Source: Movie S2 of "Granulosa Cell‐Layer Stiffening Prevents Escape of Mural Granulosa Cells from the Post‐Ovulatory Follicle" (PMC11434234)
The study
The authors ask what determines whether mural granulosa cells (mGCs, the cells that later form the corpus luteum) stay in or leave a mouse follicle once it is opened, using cultured follicles and ovaries from superovulated mice.

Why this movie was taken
It is the in vivo part of the puncture test. Weaned juvenile Kunming mice received PMSG, then hCG 48 h later as the ovulatory signal; no gene knockdown is described for this experiment. Ovaries were punctured with a microneedle and pressed with its blunt side by one operator blinded to group, under a stereo microscope. There is no fluorescent marker; colours are those of ordinary stereo microscopy. H labels give hours after hCG injection; the paper's time points are H0, H1, H6 and H10, and H6 and H10 are legible in the first frame supplied. That frame seems to be a transition, so the exact panel layout is unsure. Scale bars 1 mm. No clock is printed; frame interval and playback speed are not given.

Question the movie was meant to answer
What, if anything, comes out of the ovary when it is punctured and pressed, and does this depend on time since hCG?

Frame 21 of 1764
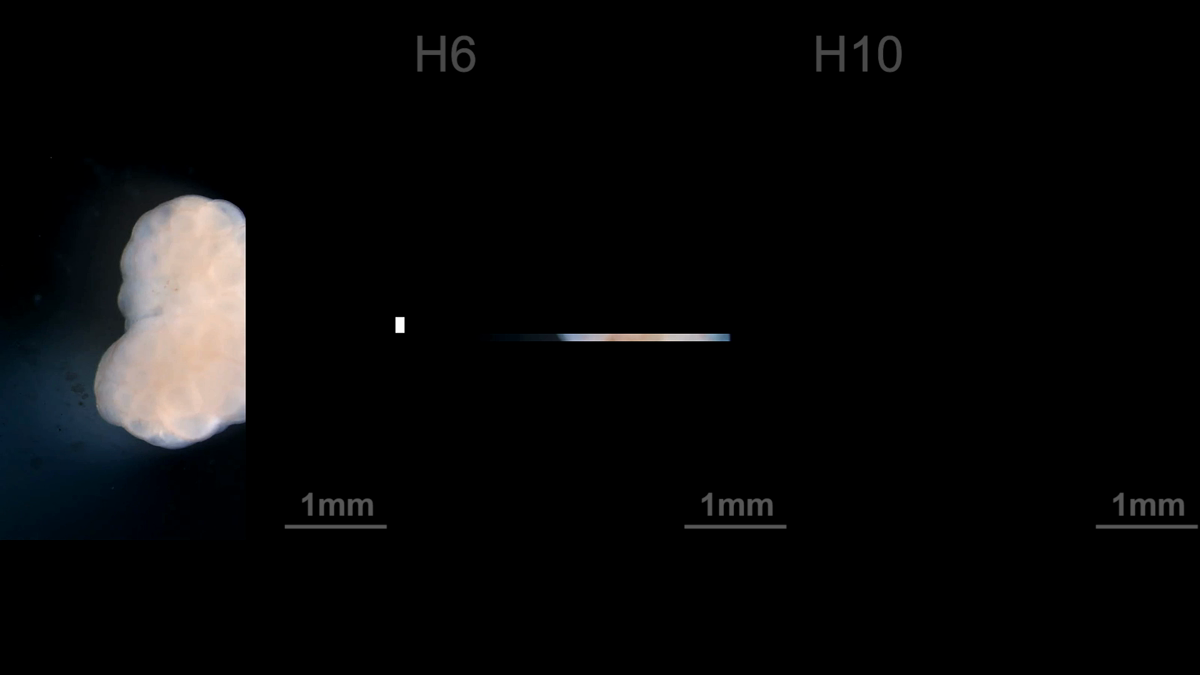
The PMSG-primed mouse ovary carries a crop of large antral follicles, which probably form the rounded bulges, a few tenths of a millimetre across, that scallop the surface of the one ovary now in view. Each such follicle is a fluid-filled sac. Vascular theca lies outside a basement membrane, layers of mural granulosa cells (mGCs) line the inside, and the cumulus-enclosed oocyte projects into the antrum.

PMSG acts like FSH to grow these follicles; hCG then acts like LH, mainly through receptors on the mGCs. In mice, rupture typically follows about 12 hours later, releasing the oocyte and cumulus while most mGCs stay behind to luteinise. Retention therefore has to hold when the wall opens and fluid rushes out. The needle imposes that opening before natural rupture, and pressing adds an expelling force, so what emerges tests how firmly the mGCs are held to one another and to the wall at each time after hCG.

For now the visible ovary appears intact, with no needle, wound or escaping tissue. Its label is not legible, so its hCG stage is uncertain, and the H6 and H10 ovaries are not yet properly revealed. This frame cannot yet say anything about retention.

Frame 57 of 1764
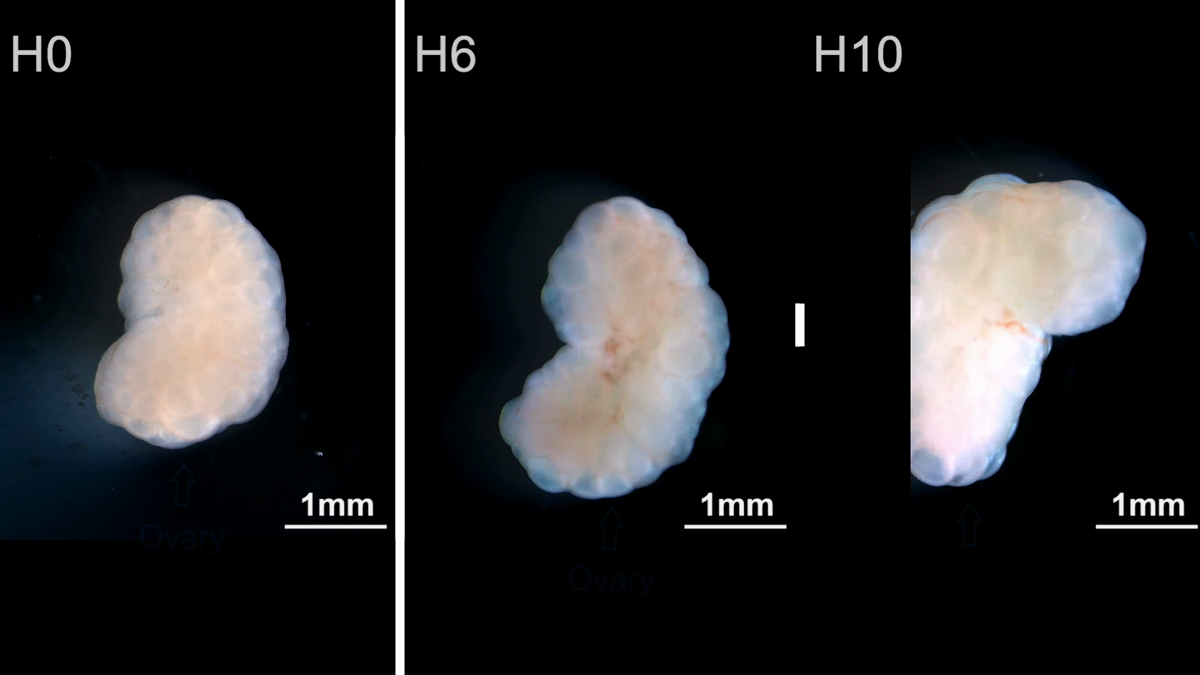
The three ovaries now stand at successive points between the ovulatory signal and rupture, all apparently still unpunctured. The ovary left unassigned in my first note is H0: its follicles have had PMSG-driven growth, but hCG has not yet had time to act. By H6, LH-receptor signalling should have reprogrammed the mGCs, and by H10 follicles are typically within a few hours of rupture. Consistent with this, the still partly revealed H10 ovary has broad, translucent bulges and no obvious rupture site.

H6 and H10 also show reddish streaks near the indentation, probably blood in vessels entering at the hilum, whereas H0 is uniformly pale. In other work, hCG raises ovarian blood flow and vascular permeability, which helps fluid enter follicles. That could explain both the streaks and the larger H6 and H10 outlines, but with one ovary per stage, orientation, lighting and animal differences could too. Nothing has emerged, so mGC retention remains untested.

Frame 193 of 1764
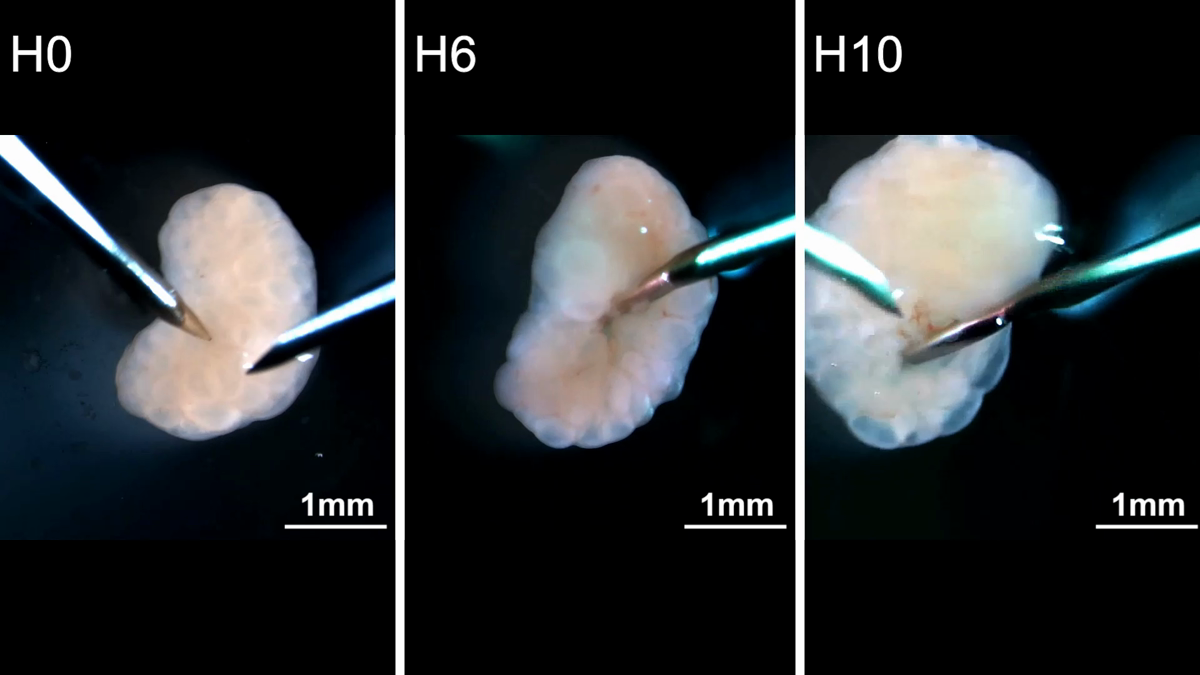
The ovaries go from resting to mechanically loaded: metal tips now rest on or press into all three, near the middle and the hilar indentation. Until then every ovary had held its shape, and H10, once fully in view, showed intact bulging follicles and no rupture site, so these follicles had not visibly opened on their own.

Antral fluid barely compresses, so pressing should transmit force through the follicles and stretch their walls where support is weakest, usually the thin outer surface. At H10, clear domes bulge along the margin beside the tool, as expected of fluid-filled antra under thin walls. Some were already clear beforehand, and the ovary has been repositioned, so pressure need not have made them.

No cell clump or cloudy plume is visible outside any ovary, and I cannot tell whether a wall has been pierced. Intact walls alone would hold the mGCs in, so this does not yet show that the cells themselves resist expulsion.

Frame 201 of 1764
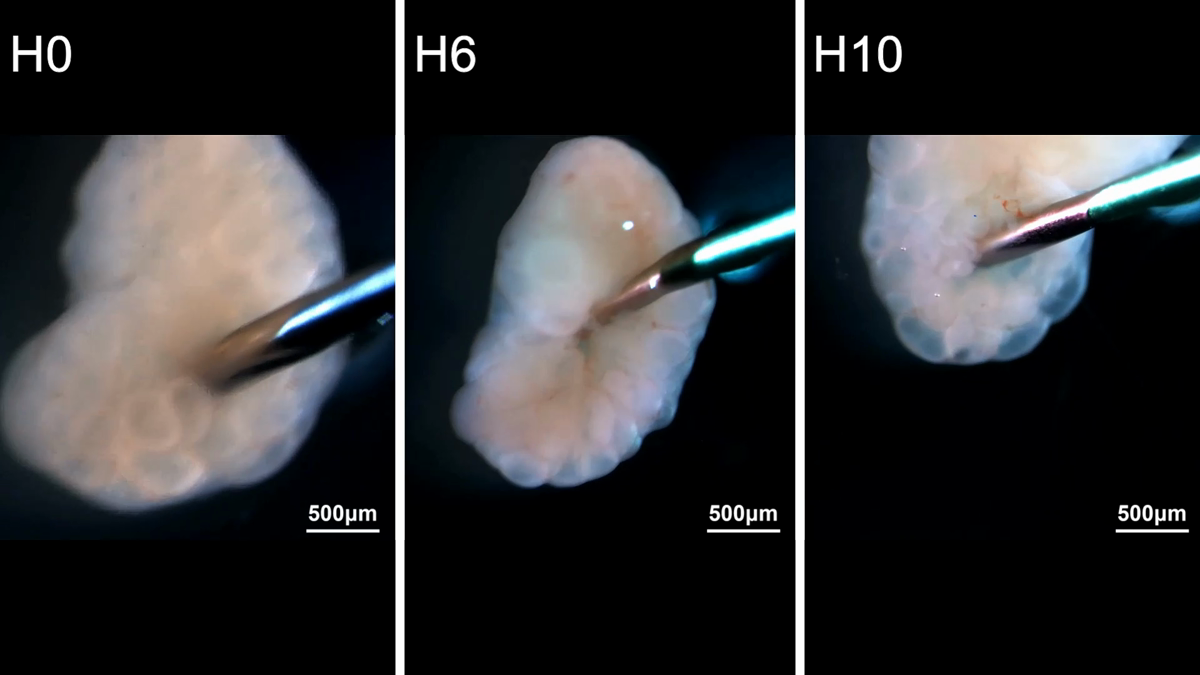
The follicles still hold their contents in all three ovaries. At H0, a second tip briefly passes over or touches the lobe beside the holding tool. When it withdraws, several follicles there stand out as pale rings around clearer centres. A ring is what a wall of theca and stacked mGCs around a fluid-filled antrum should look like. Local stretching by the holding tool, or a tilt of the ovary, probably brought these follicles into view; a puncture is possible, but no clump, plume or collapsed follicle shows one.

At H10, the clear marginal domes stay rounded with one tool still pressing, so these particular follicles have probably kept their antral fluid. Small pale lumps at that tool's tip remain part of the ovarian surface, so I would read them as follicles or compressed tissue rather than expelled mGCs. H6 only shifts slightly.

The H0 ovary, and to a lesser degree H6, looks larger because the view is zoomed, not because it is swelling; H10 keeps its size. Retention by the mGCs themselves remains untested.

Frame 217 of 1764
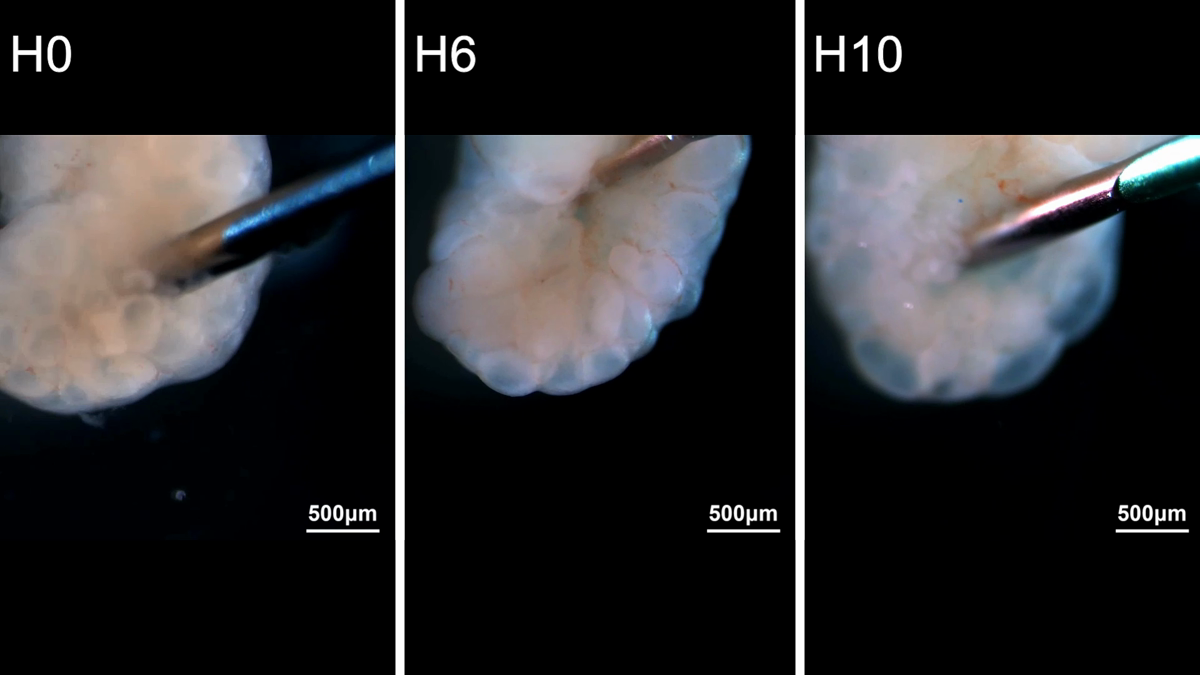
An H0 follicle has probably been opened, and the first material may be leaving an ovary. A needle presses into the group of ringed follicles in the lower lobe. As it bears down, a faint, cloudy wisp appears just outside the nearby margin and stays attached there after the tip withdraws. The largest ring is no longer clear, as expected if its antrum drained and its wall folded, although the ovary also shifted and deformed.

The wisp could be mGCs carried out with antral fluid, but a cumulus mass or torn surface tissue would look similar here. Loss of mGCs would be plausible: puncturing PMSG-primed follicles is a standard way to harvest granulosa cells. The separate speck in the fluid was there before this needle contact, so this press did not release it.

H6 and H10 follicles remain rounded under their holding tools, with no second needle applied, so no comparison between stages is possible yet.

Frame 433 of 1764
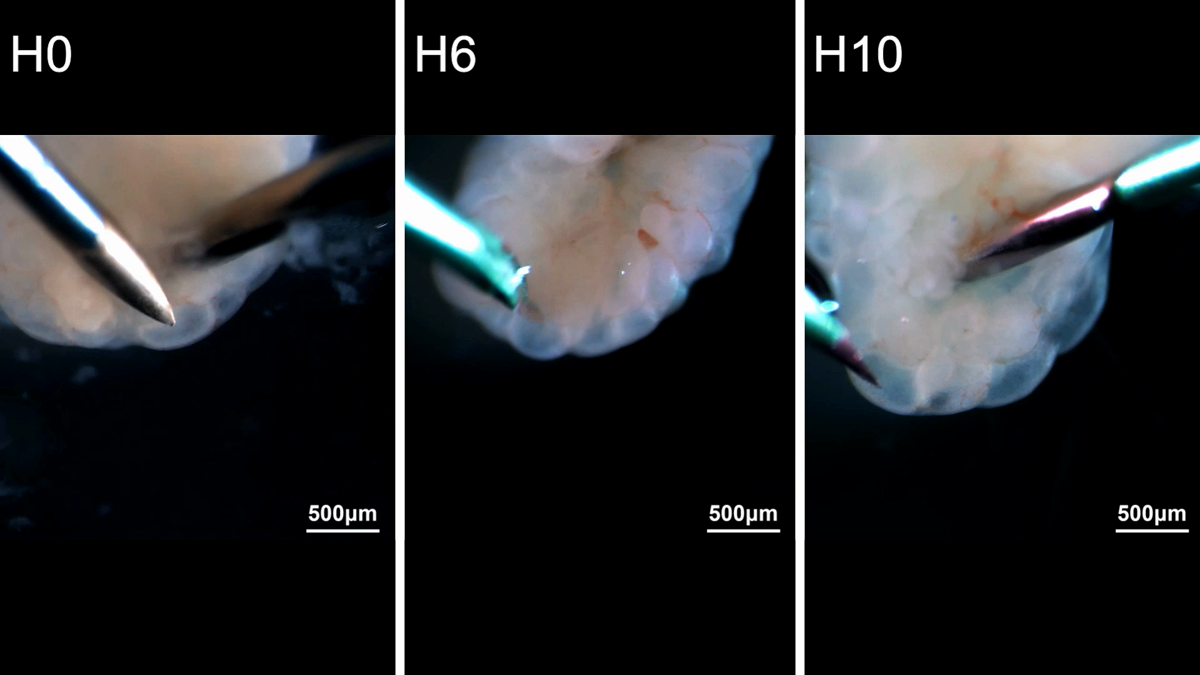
The H0 follicles shed material as they are pressed, well beyond the first wisp. Over the next presses, ragged wisps and small clumps appear in the fluid below the lobe, and a large cloudy mass then lies at the margin between the needle and the holding tool. Loosely held mGCs carried out of opened follicles would look like this. The view jumps between presses, so the mass cannot be traced to one follicle, and cumulus or torn tissue remains possible. H6 and H10 have clean surroundings, but neither has visibly been opened, so this is not yet a difference in retention.

The authors mark the clear marginal domes as pre-ovulatory follicles, supporting the reading of fluid-filled antra under thin walls. By the scale bar the marked domes are about 0.20-0.33 mm across at H0 but up to about 0.4 mm at H10, where the typical one is about 0.36 mm. This is consistent with antral expansion after hCG, though only one ovary represents each stage. The movie was paused for this marking, so the stillness says nothing about retention.

A needle tip now lies at or over a marginal follicle in each ovary. The domes remain rounded, with no new plume since the pause. A small dark red patch has just appeared at H6 between follicles, where there was none moments earlier; it could be a small bleed or a vessel brought into view.

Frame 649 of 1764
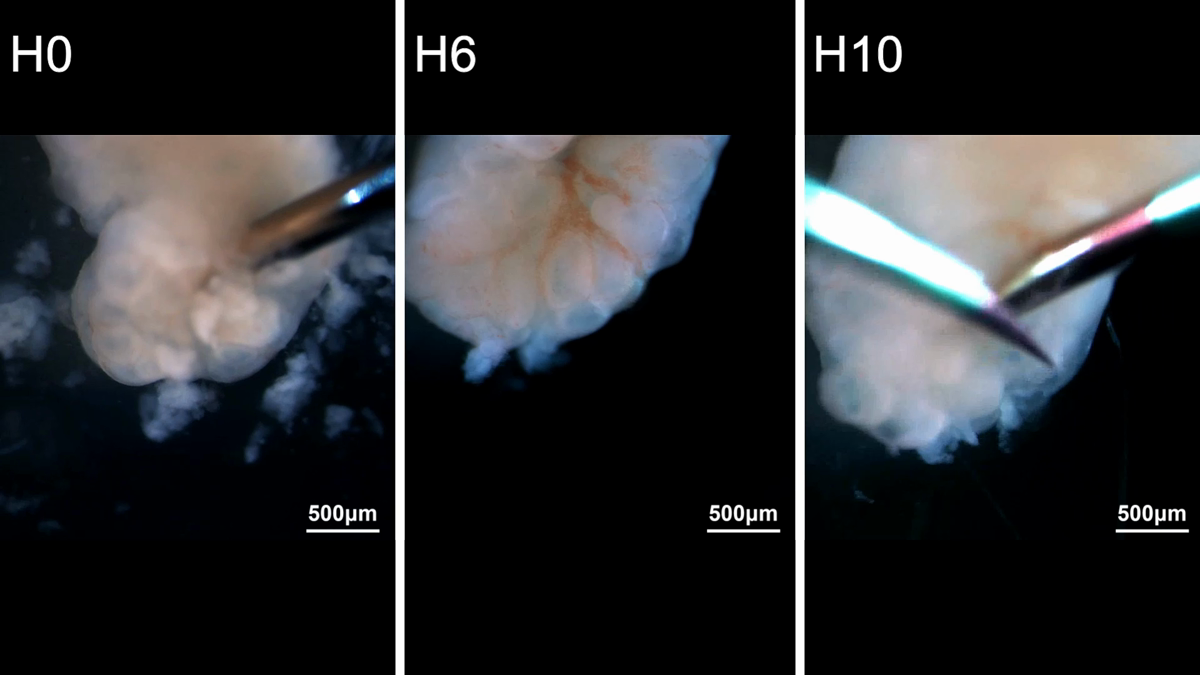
The three ovaries now respond differently to opening. At H0, a pale mass wells up around the pressing needle, and further presses leave separate cloudy clumps on both sides of the lobe; a new one emerges at the lower margin and enlarges during pressing. This fits mGCs leaving opened follicles in loosely joined masses.

H10's large clear domes are opened one after another. The first is drawn into a point by the needle, then gives way and shrinks to a ragged remnant, and a small loose clump lies in the fluid just below. As the next domes collapse, only a few more clumps appear, while the walls stay as attached tufts. So few, small bodies from such large follicles are what cumulus-oocyte complexes would look like, whose matrix typically expands by this stage, but mGCs are not excluded. At H6, two marginal domes give way in the same manner; each leaves a single tuft that stays attached, with only flecks and a fine thread outside.

Fluid escape without wholesale cell loss would suggest that hCG has strengthened mGC attachment to neighbours or the wall. The tufts could also be torn wall or sticky cumulus matrix, and press number, force and opened follicles are not matched.

H6 also bleeds beneath its surface: the red patch spreads about ninefold, to roughly 0.07 mm2, and fills the grooves between follicles as branching streaks. The handling has therefore broken vessels, probably in the stroma or theca, since mGC layers are avascular.

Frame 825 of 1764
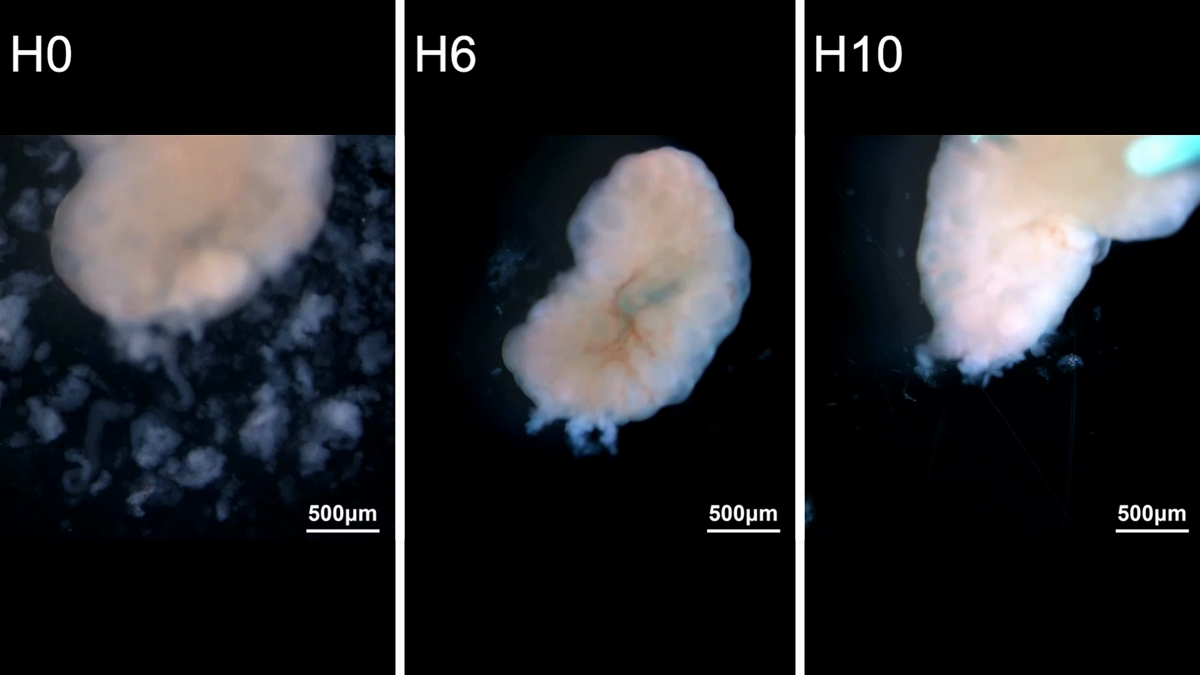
The H0 follicles are losing their mGC lining in bulk, while H6 and H10 lose little. The authors outline both the free H0 clumps and the attached H6 tufts as mGC layer, so at H6 my torn-wall alternative now looks less likely; H10 is unmarked. After that pause, each press at H0 adds many more clumps until the fluid below the lobe is full of them, including curled ribbons. Cells leaving as strips suggests that, at H0, mGCs still hold one another and the weaker bond is to the follicle wall.

At H6, renewed needle contacts open more follicles, so the two tufts become a row of several along the lower margin. These mGCs protrude without leaving, and the whole ovary shows only a few faint flecks nearby. The blood streaks between its follicles stop spreading, so the bleed was limited. H10 keeps a ragged fringe, and a small, compact clump beside it could be a cumulus-oocyte complex. Several clear follicles were still present in that lobe at the pause; it looks opaque and narrower afterwards, probably after more draining, though glare and a change of view contribute.

Stronger mGC anchorage by 6 h after hCG would explain this, perhaps through adhesion to the basement membrane, but pressing remains unmatched.

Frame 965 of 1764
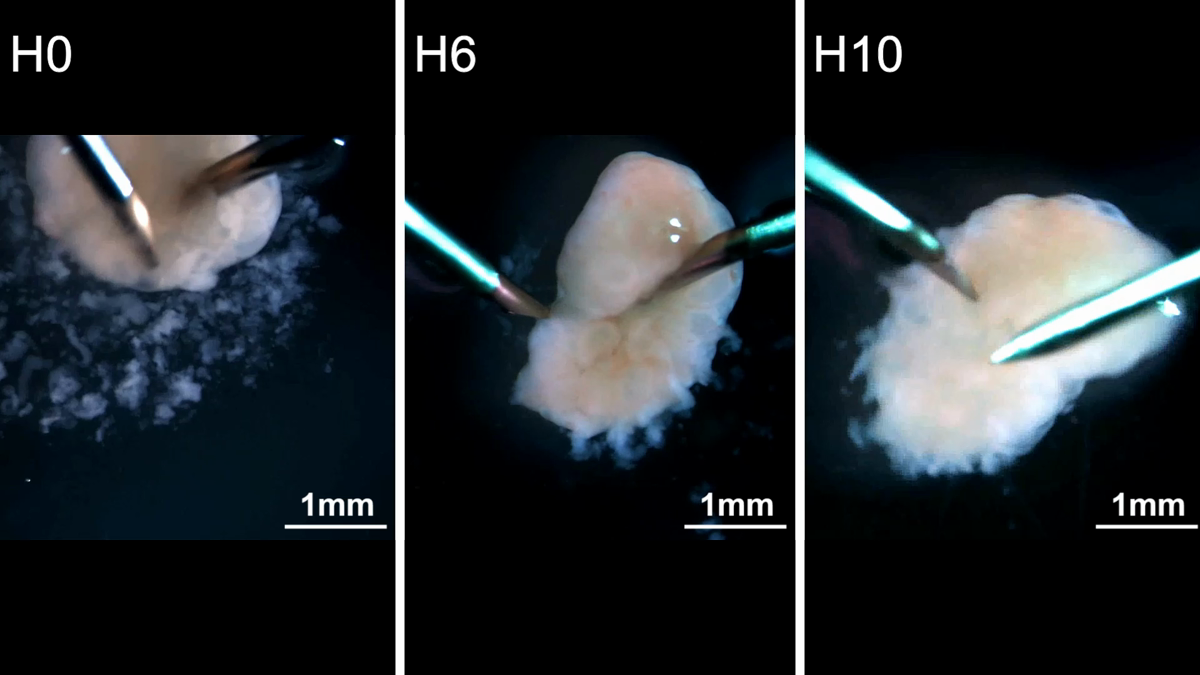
At H6 and H10, more follicles give way, yet most of their exposed mGC layer stays anchored. As needle contacts continue, H6's row of tufts lengthens into a broken fringe around the lower lobe. At H10, new tufts appear on the side of the lobe where the needle touched, extending the fringe upward. Both upper lobes stay largely smooth, with some clear domes still at H10's margin, so the fringe follows local opening rather than spreading through the ovary.

Retention is not absolute: a few loose clumps lie below H6, but nothing like H0's persistent cloud, whose clumps look smaller because the view is wider, not because they broke up.

Holding through repeated pressing makes too few presses a weaker explanation, although force and opened follicles remain unmatched. The mGCs have probably strengthened their grip on surrounding matrix, perhaps through integrins: in other mice, fibronectin and integrin were found in granulosa cells 4 and 8 h after hCG, with focal adhesion kinase activated [PMC5805282]. Sticky, hyaluronan-rich matrix, which cumulus cells and nearby mGCs make after hCG, could also help hold the tufts.

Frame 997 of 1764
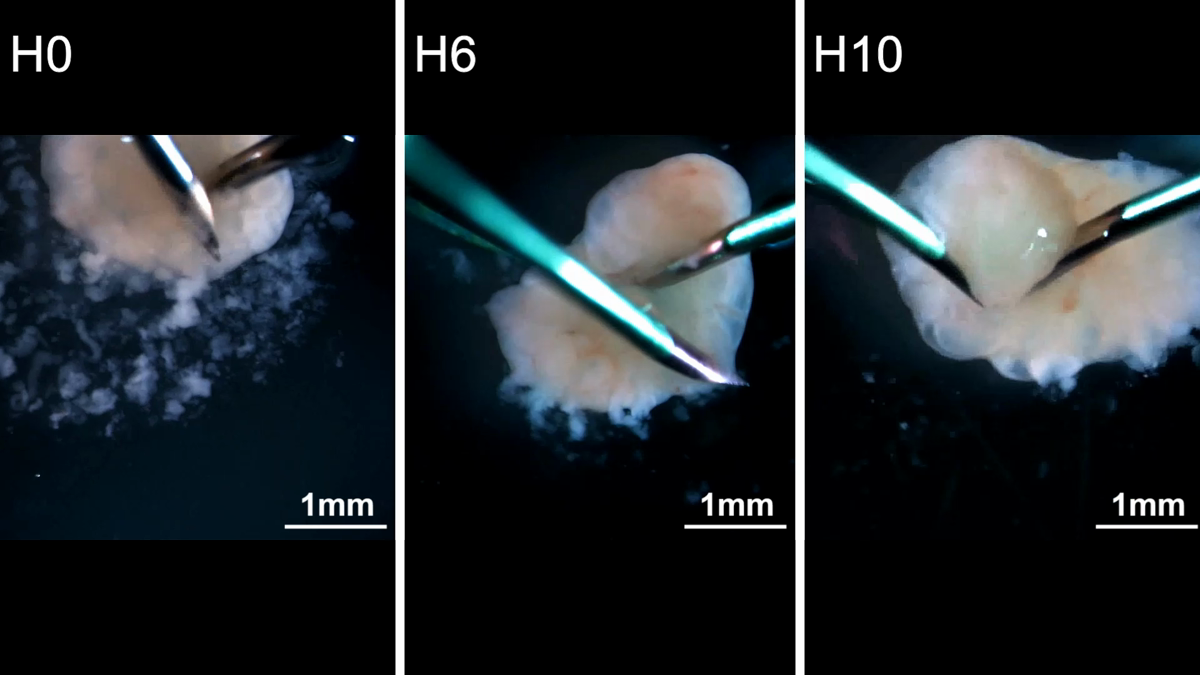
The H0 follicles are still giving up mGCs even after so much loss. As the needle presses, a fresh, dense clump emerges at the lower margin and stays there as the cloud's newest part, so each press probably opens another follicle or empties one further.

The H10 mGC layer meets a different challenge: the ovary is swung and turned through the fluid between presses, which adds drag to the squeezing. Its fringe keeps its tufts throughout, and only sparse flecks drift below. Tufts tethered only by a sticky film might be expected to strip off, so this modestly favours anchorage to the wall, although a hyaluronan-rich matrix can also be tough. The smooth lobe pinched between the tips bulges without visibly spilling cells. It is wider than a typical follicle, so I read it as squeezed ovarian tissue that may not be open there.

At H6 the needle moves to the opposite side of the lower lobe; the fringe holds, with a few flecks below. The turning changes which margin is visible, so I would not count new tufts at H10.

